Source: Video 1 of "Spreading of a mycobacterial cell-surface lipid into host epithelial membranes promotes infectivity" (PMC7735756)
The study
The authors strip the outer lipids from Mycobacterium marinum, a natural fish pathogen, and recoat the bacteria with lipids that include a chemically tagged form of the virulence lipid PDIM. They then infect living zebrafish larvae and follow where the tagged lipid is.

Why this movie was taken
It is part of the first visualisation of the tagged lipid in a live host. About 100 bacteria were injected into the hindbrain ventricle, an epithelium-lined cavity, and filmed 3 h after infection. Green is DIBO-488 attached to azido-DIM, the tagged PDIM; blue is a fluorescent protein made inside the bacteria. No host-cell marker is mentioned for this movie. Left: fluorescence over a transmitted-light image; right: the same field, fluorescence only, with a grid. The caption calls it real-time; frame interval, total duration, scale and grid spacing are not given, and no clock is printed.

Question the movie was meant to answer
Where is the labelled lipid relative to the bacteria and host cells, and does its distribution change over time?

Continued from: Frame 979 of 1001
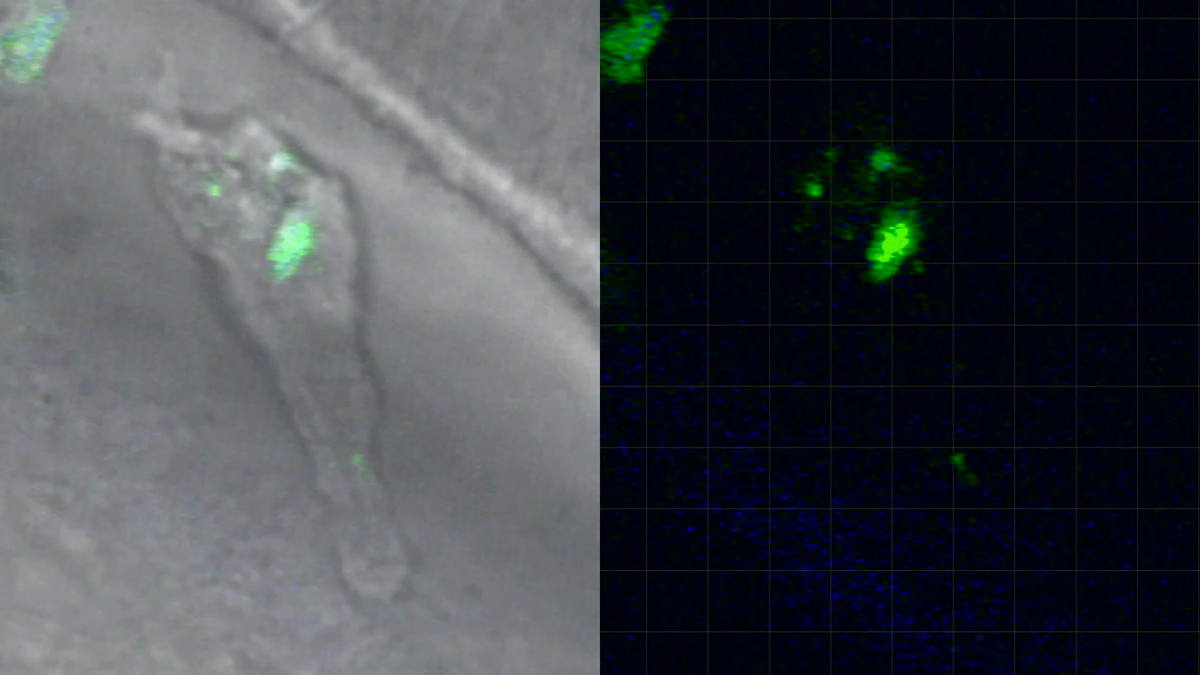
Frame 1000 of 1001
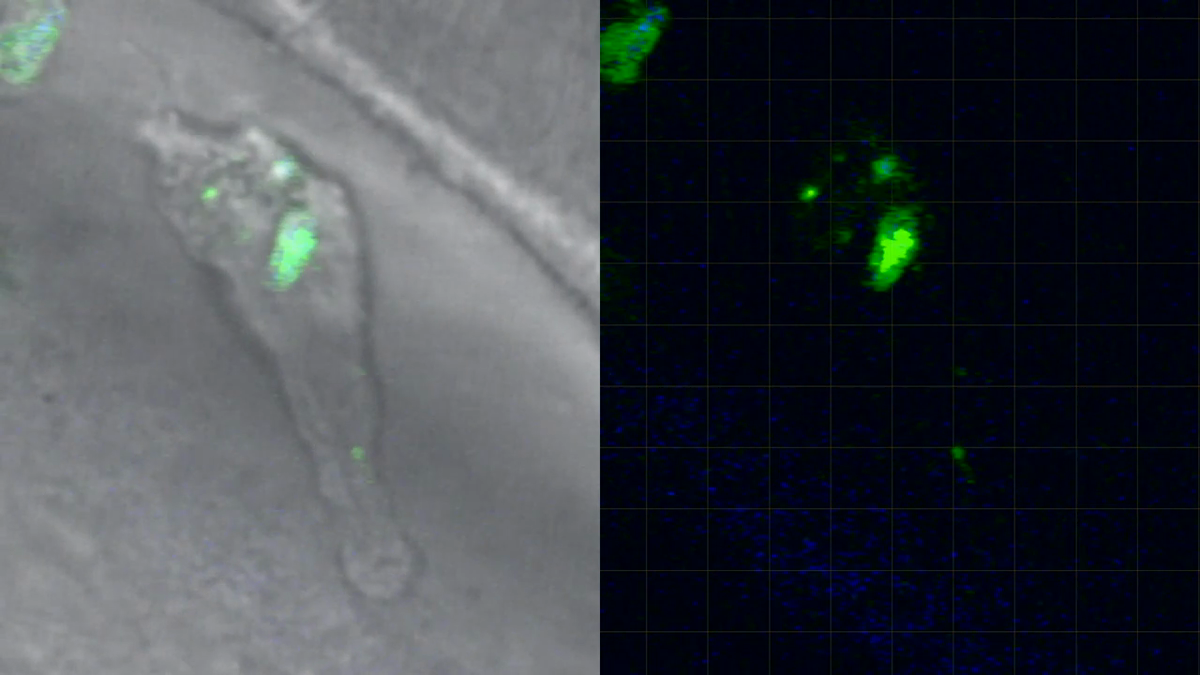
The phagocyte is withdrawing its slender upright branch, leaving a short, blunt stub, probably as actin support is lost, although the branch may partly have left focus. The rounded end of the arm, already set off by a narrower neck, hardly changes, so the cell is again reshaping its front without crawling.

The bacterial cargos ease slightly farther toward the arm, while the main arm lipid spot creeps toward them. This suggests that the stretch of cell between them is shortening a little, rather than that lipid is being sent one way. The first body stays elongated with intense azido-DIM, and the one nearer the front keeps bacterial signal and lipid together. The lipid spot across from them sharpens but hardly moves.

As the movie closes, most in-focus azido-DIM lies with the bacteria, while a smaller share persists in spots without clear bacterial signal. The movie supports lipid lying in mobile host compartments, but shows neither its initial transfer nor clear net spreading.

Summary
A phagocyte, probably a macrophage, carries probably at least three *M. marinum* bodies or clumps in the hindbrain ventricle. No clock is printed, so times are frame numbers. At frame 1, about 3 h after infection, most azido-DIM surrounds bacterial signal, but spots without it already lie elsewhere in the cell.

The cell repeatedly remodels its protrusions, probably through actin assembly and cortical contraction. Its tip process widens and collapses (121–190), a forked ruffle forms (214), and a flank lobe replaces it (376). Vesicle-rich cytoplasm then flows through a neck into an advancing bulb (502–640), with the first bacterial body following late. The advance stalls and reverses (715–808), and new processes form and shrink (895–1000).

The bacteria shift and change apparent shape, mostly by tilting and refocusing. The second body fades by 166 and probably returns at the flank (about 550–720). Another bacterial patch shows among the tip vesicles (about 244–400), faintly in the bulb while the flank patch is also visible (about 563–589), and probably again near the front (from about 785). Lipid spots move inward and outward, often with the cytoplasm and sometimes farther than the nearby outline.

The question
Partly answered. Most visible azido-DIM lies with the bacteria at the start and end (roughly two thirds and three quarters). In mid-movie the visible bacterial share falls to a half or less, because the first body's signal shrinks and later recovers, probably by tilting and leaving focus. Lipid away from the bacteria fluctuates without a lasting rise, so this is not net release. That lipid lies in spots and faint mesh within or at the edge of the phagocyte. The brighter spots lack the bacterial signal seen in bodies of similar lipid brightness, so some azido-DIM has probably reached host vesicles or membrane, in line with earlier work showing that PDIM transfers to macrophage membranes [PMC7456886]. The distribution changes locally: a spot travels from the arm side past the bacterium (214–324), another moves along the arm (445–574), and some move outward (640–715). These changes show rearrangement, not clear net spreading. Transfer itself is never seen, and some spots were present from the start. Without a host membrane marker or volume imaging, shed fragments, autofluorescence and focus changes remain possible.

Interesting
1. Two lipid spots pass each other and keep going in opposite directions (214–340), and others travel along the arm both ways (445–574, 640–715). Azido-DIM may enter endosomes moved along microtubules, although cortical flow could contribute to some movements. Other mycobacterial envelope components have been found in endosomal compartments [PMC7378356]. Confidence: high for movement, low to moderate for mechanism. Test: track spots in 3D with Rab5, Rab7 and membrane markers, with and without nocodazole.

2. Vesicles and small lipid spots enter the bulb before the first bacterial body (502–640), while a fainter bacterial patch seems to enter with them. The larger phagosome's bulk or cytoskeletal tethering may delay it, so cell shape could influence where bacteria sit. Confidence: moderate for the delay, low for the cause. Test: compare bacteria with beads of several sizes while imaging actin and the phagosome membrane.

3. A neighbouring object with its own cell-like outline, possibly another phagocyte, carries azido-DIM across most of its visible area, with elongated, branching bacterial signal inside (121–1000), unlike the focal cell's separate spots. It may hold a larger bacterial clump or have wider lipid spread; autofluorescence could contribute. Confidence: low. Test: image whole marked phagocytes, relate host lipid signal to bacterial load, and include untagged-lipid controls.

